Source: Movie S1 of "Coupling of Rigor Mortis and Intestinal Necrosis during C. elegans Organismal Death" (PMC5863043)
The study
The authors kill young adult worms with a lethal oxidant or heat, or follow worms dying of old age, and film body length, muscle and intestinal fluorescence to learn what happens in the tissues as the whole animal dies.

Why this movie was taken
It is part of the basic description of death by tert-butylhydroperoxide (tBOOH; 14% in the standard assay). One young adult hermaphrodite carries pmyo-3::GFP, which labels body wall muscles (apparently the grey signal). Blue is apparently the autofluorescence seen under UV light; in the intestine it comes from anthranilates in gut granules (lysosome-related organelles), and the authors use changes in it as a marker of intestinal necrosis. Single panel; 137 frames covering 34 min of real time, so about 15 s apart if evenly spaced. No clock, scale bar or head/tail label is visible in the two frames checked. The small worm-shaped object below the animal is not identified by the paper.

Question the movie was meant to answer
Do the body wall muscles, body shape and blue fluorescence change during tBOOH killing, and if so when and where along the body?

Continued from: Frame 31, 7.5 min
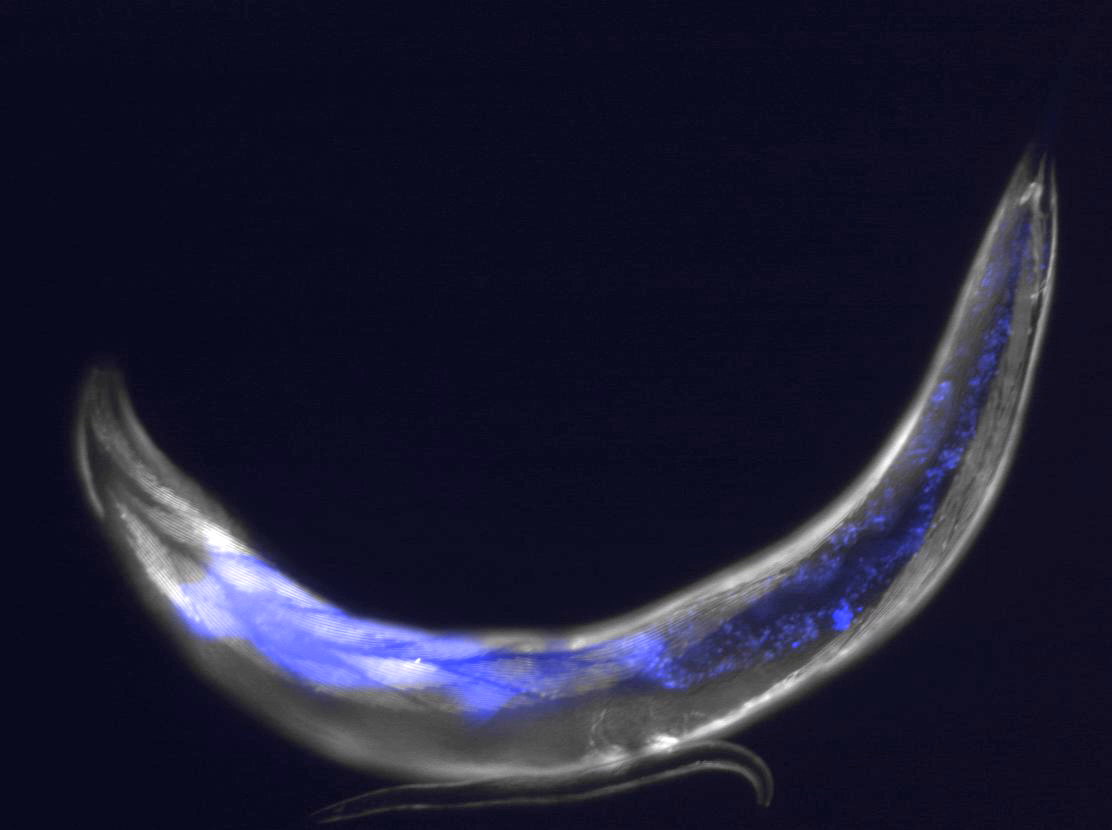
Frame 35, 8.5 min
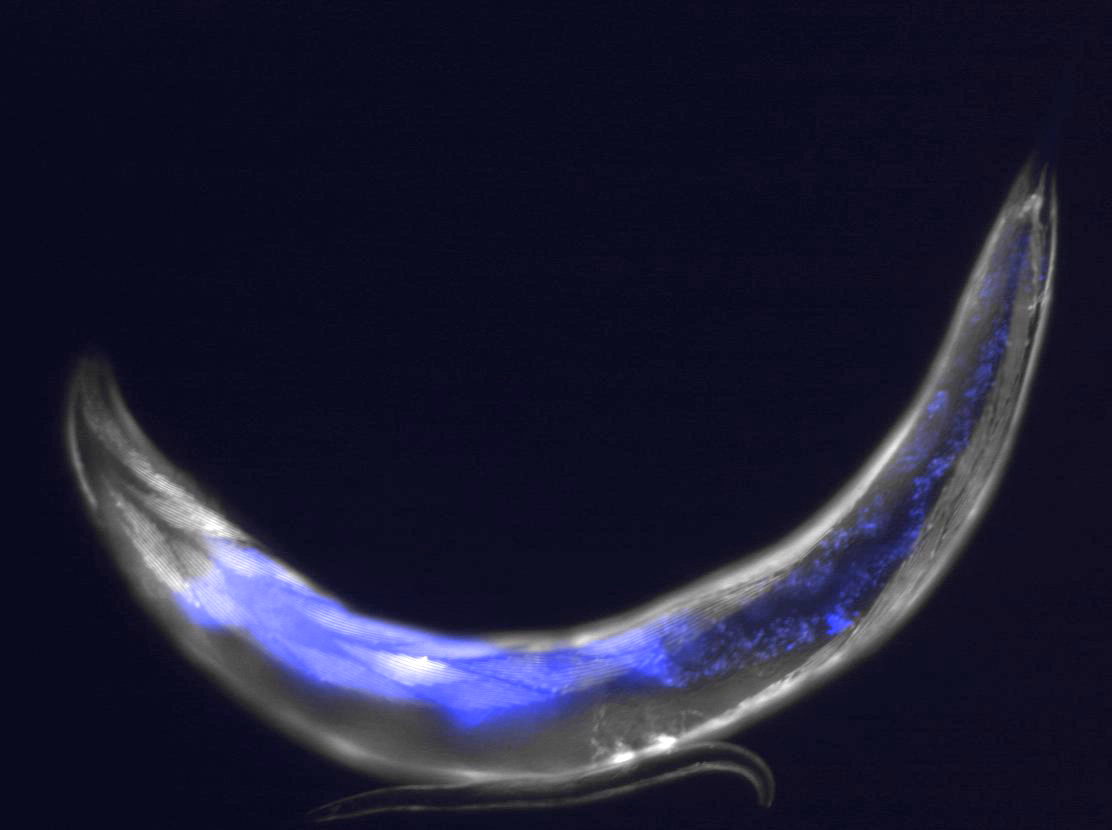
The necrosis is now consolidating behind the head more than advancing. The intestine between the deep ventral cell and the front of the cells dorsal to the vulva, dim at 7.5 min, gains diffuse glow steadily to 8.5 min, as does a strip along the ventral edge of the earlier-failed region. This fits anthranilate release in intestine that was lagging rather than spared, though scattered light from bright neighbours could contribute. The rear edge hardly moves, and the cells dorsal to the vulva keep visible granules behind it, so the wave may be pausing at a cell border. Posterior granules look slightly softer but stay separate, and a focus shift could explain that.

The whole body holds at its shortest, about 16% below its starting length, but that balance hides opposite changes. Muscle over the first-failed intestine lengthens by roughly 2 to 6% depending on the landmarks, and the head tip moves outward, while the vulva stays put and the vulva-to-tail stretch loses about another 1%. The anterior muscle may be losing tension, or may be stretched by pressure as contraction builds behind it; a lock in full rigor would not allow this.

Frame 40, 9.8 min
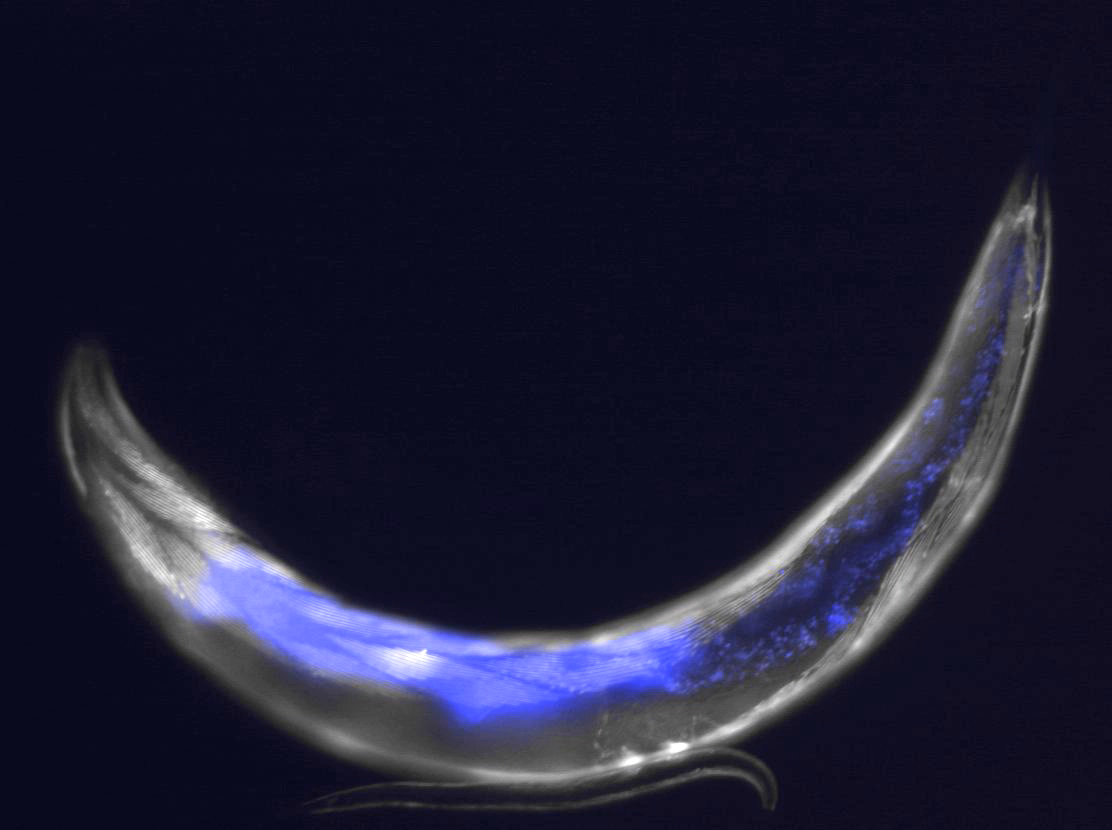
The posterior body wall muscles now probably shorten on their own account. Throughout the interval the tail draws in gradually while the vulva drifts tailward, so the two converge by roughly 2 to 3%; a posterior simply dragged toward the head would not do this. Ventral muscle near the tail also looks more folded, which fits local contraction, although slight bending could contribute. The intestine beneath still holds discrete granules, so muscle contraction here precedes intestinal necrosis.

Farther forward, the stretch of intestine just ahead of the vulva brightens steadily, supporting late anthranilate release, while its rear edge stays roughly fixed relative to nearby granules. The wave therefore still appears held at that border. The first ring to fail is now fading, its dorsal and ventral cells turning pale, so released anthranilates are being lost or destroyed there while other cells are still filling.

The head tip extends and the anterior trunk lengthens by roughly 2 to 4%, with total body length almost unchanged. Muscle contracting behind may be raising internal pressure and stretching a weakening anterior, or the anterior muscle may be relaxing.

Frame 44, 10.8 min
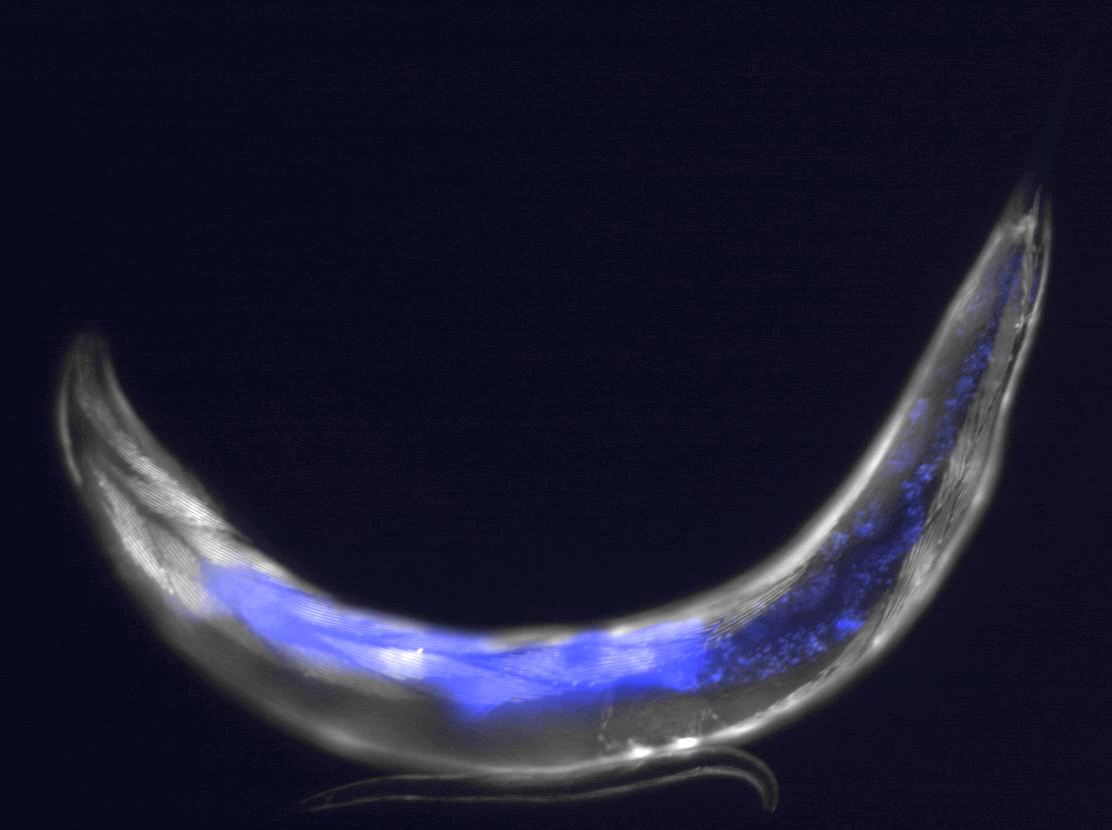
Posterior body wall muscle shortening continues, strengthening the case for active contraction there. The vulva and tail converge by roughly another 3%, the tail drawing in while the vulva moves slightly tailward. The ventral wall ahead of the tail also buckles into a more uneven outline, though some bending contributes.

The anterior keeps lengthening as the posterior shortens: the head tip extends a little more, and the vulva moves away from the failed anterior intestine. Posterior muscle may be stretching the anterior, with pressure pushing out the head; partial relaxation as contraction weakens is also possible.

The intestine at the front of the necrotic wave's border now glows evenly up to a sharper edge, so granule rupture there is probably nearing completion. That edge travels mostly with the tissue, consistent with a cell border still holding. Behind it, granules stay discrete, but faint haze rises between them, perhaps early leakage or scattered light. Posterior contraction thus precedes clear necrosis there. At the other end, the first intestinal ring loses nearly all its glow by 10.8 min, so its burst is over before the posterior has failed.

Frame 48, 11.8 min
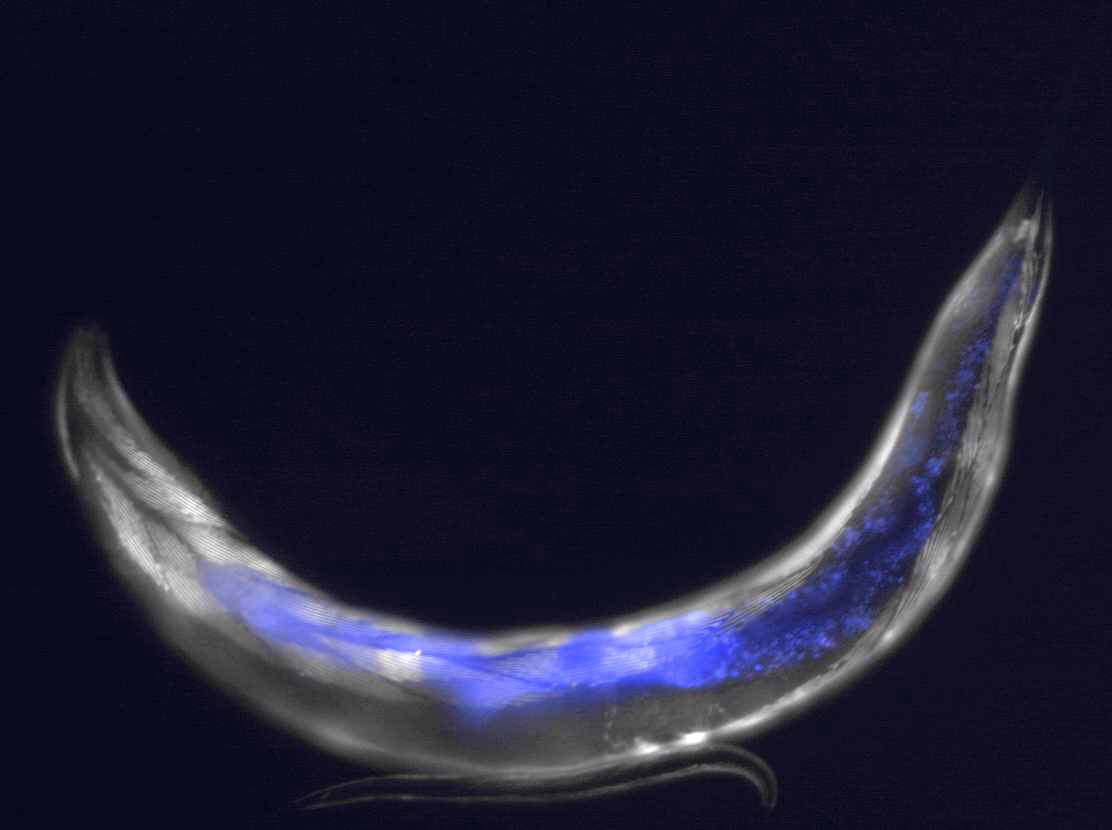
Necrosis now probably begins to breach the border dorsal to the vulva. The diffuse glow pushes tailward over intestine where granules were separate at 10.8 min, by more than the vulva or overlying muscle striations move, and its sharp edge becomes ragged. Haze also strengthens between the granules farther back, making early anthranilate leakage more likely than scattered light alone. Many granules remain discrete there, so full rupture has not spread through the posterior.

Loss of fluorescence now follows the failure tailward: with the first ring already spent, the cells behind it dim as far as the deep ventral cell. Released anthranilates may be leaving the cells, being oxidised or bleaching; the brightening is thus transient, and its loss is not recovery.

Posterior muscle tension is probably uneven. Mostly by 11.2 min, the body ahead of the tail bends into a shallow S, bulging dorsally and indenting ventrally, while the tail tip hardly moves. This fits local ventral contraction, though buckling under compression could contribute; further overall shortening is slight.

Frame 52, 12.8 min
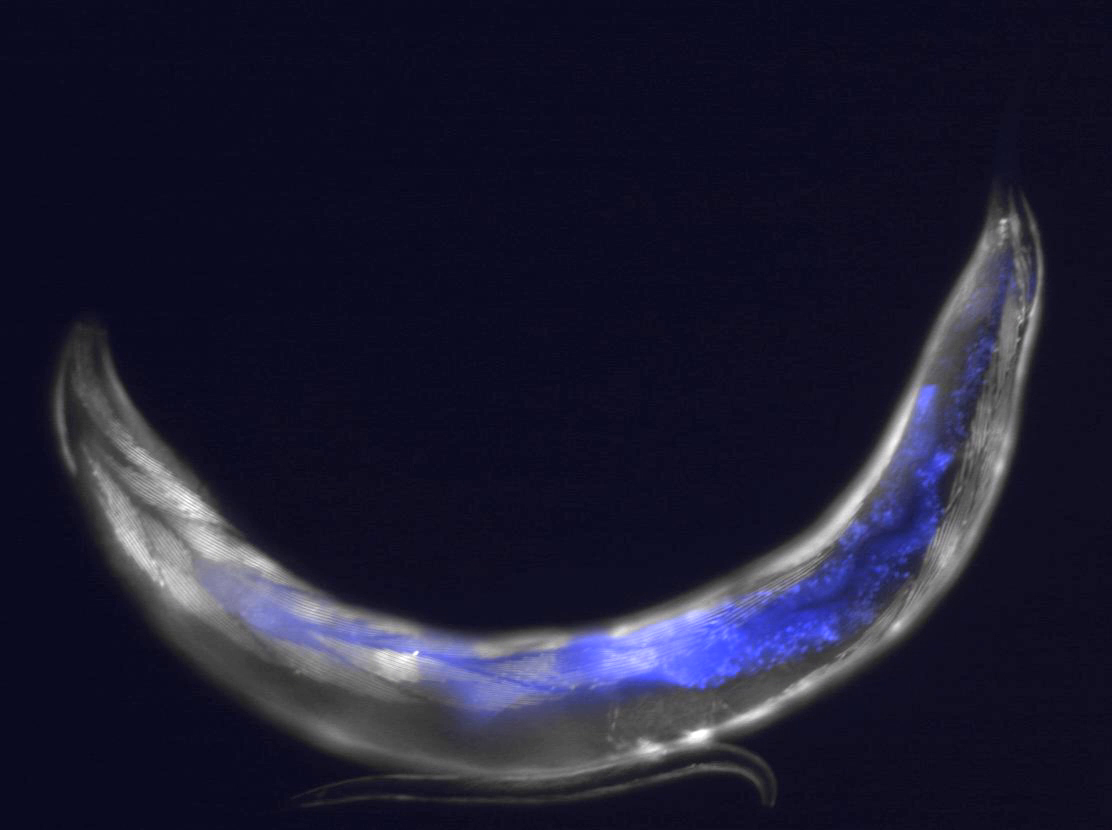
Necrosis now probably involves several posterior intestinal cells at once, not only those at the advancing front. The diffuse glow dorsal to the vulva spreads farther tailward between 12.0 and 12.8 min, while haze rises steadily behind it. A small dorsal compartment well toward the tail also brightens up to a sharp rear edge, before all the intestine between has filled. That weakens a strictly one-by-one sequence: cells may receive a shared calcium signal and differ in threshold, or oxidant may be overwhelming them in parallel. Many granules remain visible, so anthranilate release is probably still partial.

The earliest-failed anterior intestine keeps dimming, as expected if its released anthranilates are being lost or destroyed.

The tail swings dorsally, mostly by 12.2 min, and the ventral indentation ahead of it smooths out. Dorsal muscle shortening or ventral tension release could do this. The head and vulva barely move, so further overall shortening is slight, and posterior muscle contraction still precedes full intestinal failure there.

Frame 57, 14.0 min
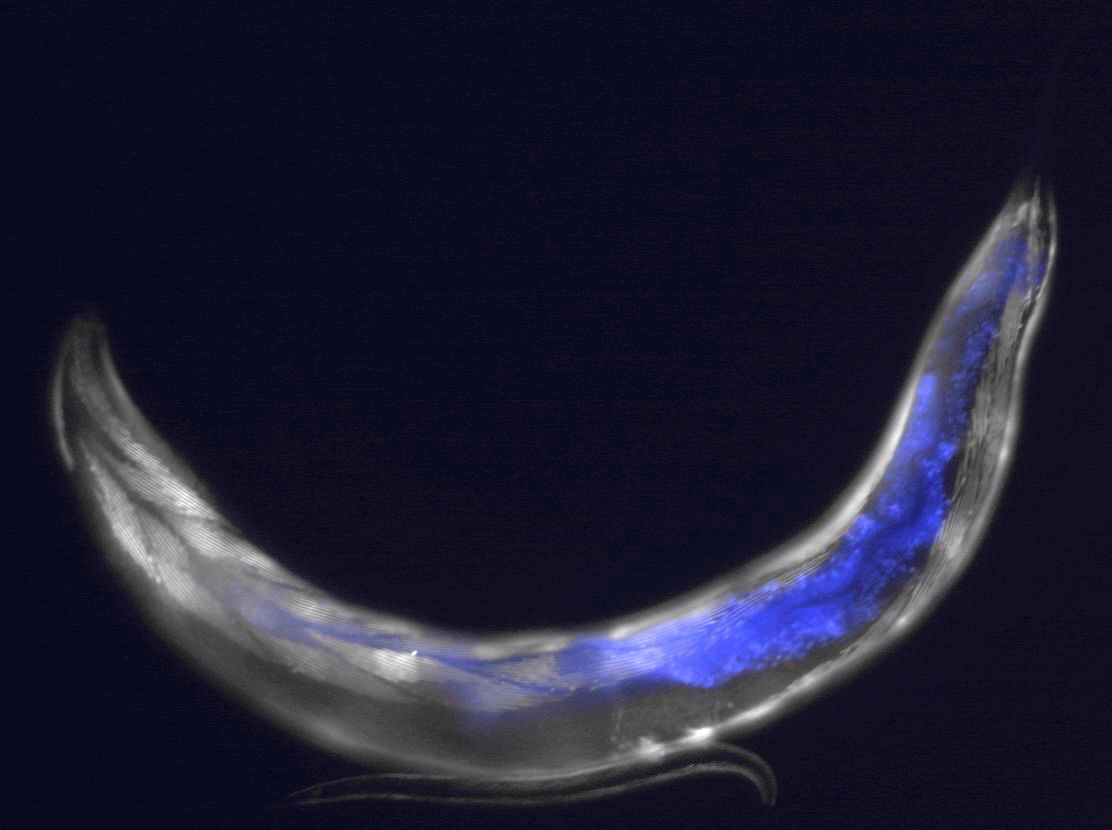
The posterior intestine is now failing along most of its length. Between the vulva and the dorsal compartment near the tail, diffuse glow strengthens and fills the remaining gaps, and haze also rises in the last intestinal cells near the tail tip. That haze lies beyond the compartment's sharp rear edge, which stays put, so parallel failure fits better than a single advancing front, although the tail's tilt may bring some of this intestine into view. Many granules remain visible, so rupture is probably still partial. The anterior intestine dims further, and dimming now reaches the stretch just ahead of the vulva, so loss of released fluorescence broadly follows the order of failure.

The tail reverses its earlier dorsal swing, moving ventrally mostly by 13.2 min, and the ventral wall ahead of it indents again. Posterior muscle tension therefore still shifts between sides: ventral contraction or dorsal release could do this, as could passive buckling. At the same time the posterior stops shortening and starts to lengthen: the vulva stays put while the tail moves outward, adding about 2% between them and about 1% to the whole body. Posterior muscle tension is probably beginning to fail as the intestine beneath it does.

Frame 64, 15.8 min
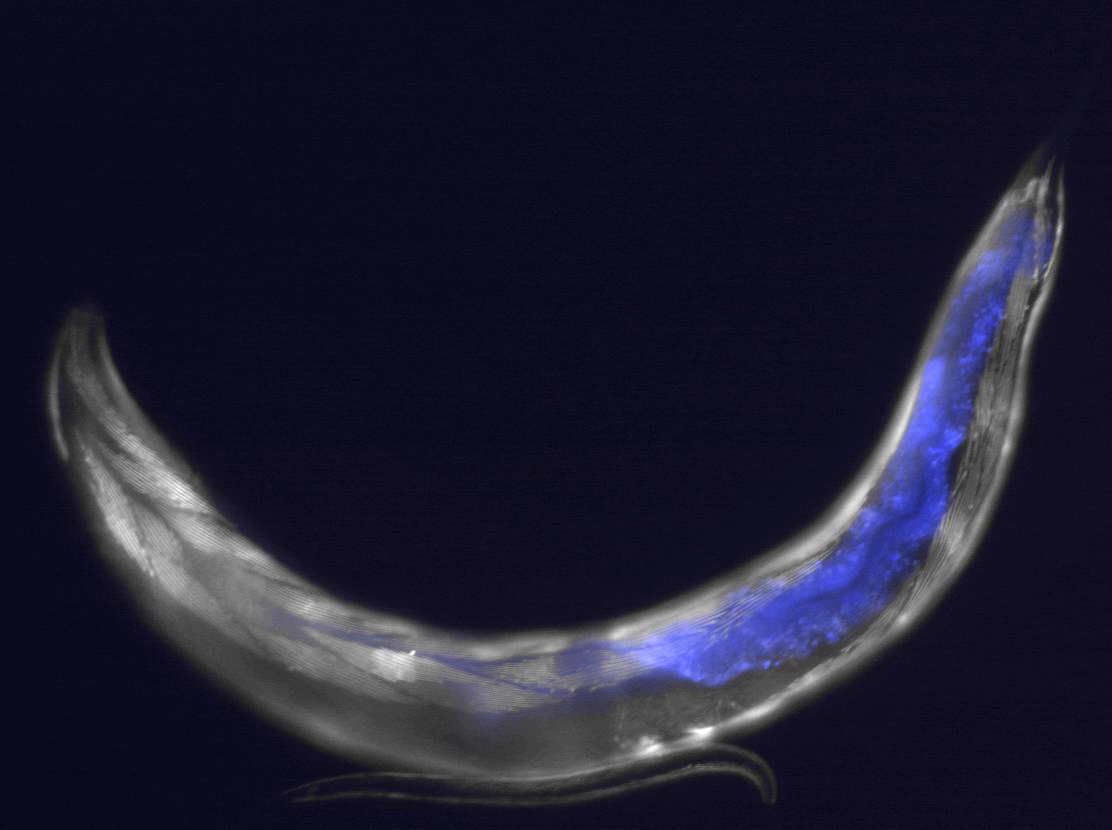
Necrosis now probably reaches nearly the whole posterior intestine. Past the dorsal compartment's sharp edge, the haze strengthens steadily, and by 15.8 min the next dorsal compartment toward the tail glows with its own border. This fits anthranilate release inside separate cells and makes the tail's tilt a weaker explanation for the earlier haze. Between vulva and tail, the glow becomes smoother as many granules lose contrast, although some persist. A winding dark line through it, probably the gut lumen or a seam between paired cells, suggests that the gut wall has not wholly disintegrated.

The anterior intestine behind the long-faded first ring now loses nearly all its glow too, and the front of the posterior glow begins to dim.

The body lengthens more clearly: the vulva stays put while the tail moves outward gradually and the head extends slightly. The vulva-to-tail distance grows by roughly 4%, undoing part of the earlier posterior shortening. Muscle tension is probably failing, with elastic cuticle and internal pressure re-extending the body, though some straightening contributes.

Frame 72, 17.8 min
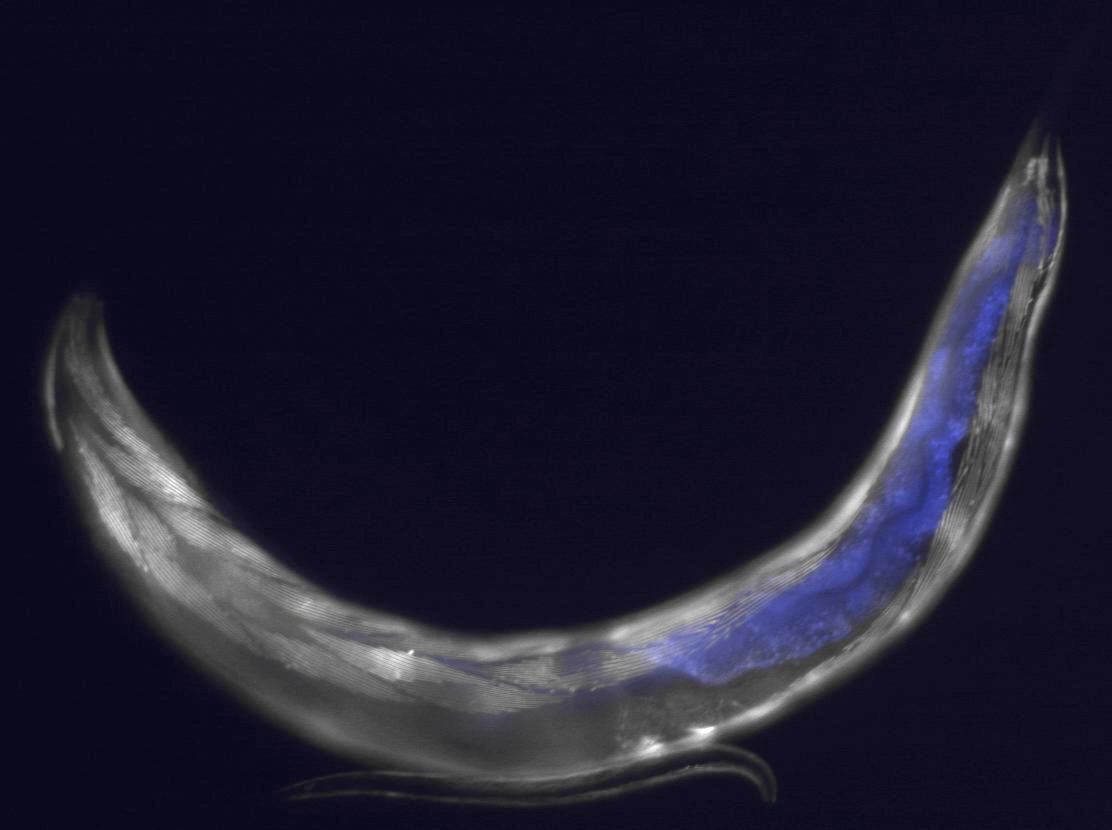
The whole intestine now appears to be past its burst of anthranilate release. No new cell brightens; instead the posterior glow fades steadily, most strongly in the cells dorsal to the vulva, and the compartments nearest the tail, the last to light up, are dimming too. Many remaining granules there lose contrast, so late ruptures probably continue, but loss now outpaces release. The muscle GFP hardly changes, so defocus is an unlikely cause. Leakage, oxidation or UV bleaching of freed anthranilates remain possible. Bleaching is plausible, because posterior granules also faded, to roughly half in about six minutes, before any rupture; but that loss ran along the whole gut at once, whereas the glow of freed anthranilates fades from head to tail, roughly 3 to 4 min after each level peaks, so release must start or speed the loss. The dark winding line persists, so the gut keeps some structure.

The body keeps lengthening slowly. The vulva stays put while the tail and head tip both move outward, adding roughly 3% behind the vulva. This smooth, two-ended extension, without bending back and forth, fits passive recoil as muscle tension fails. Muscle striations remain clear, so tension is lost without visible breakdown of sarcomeres.

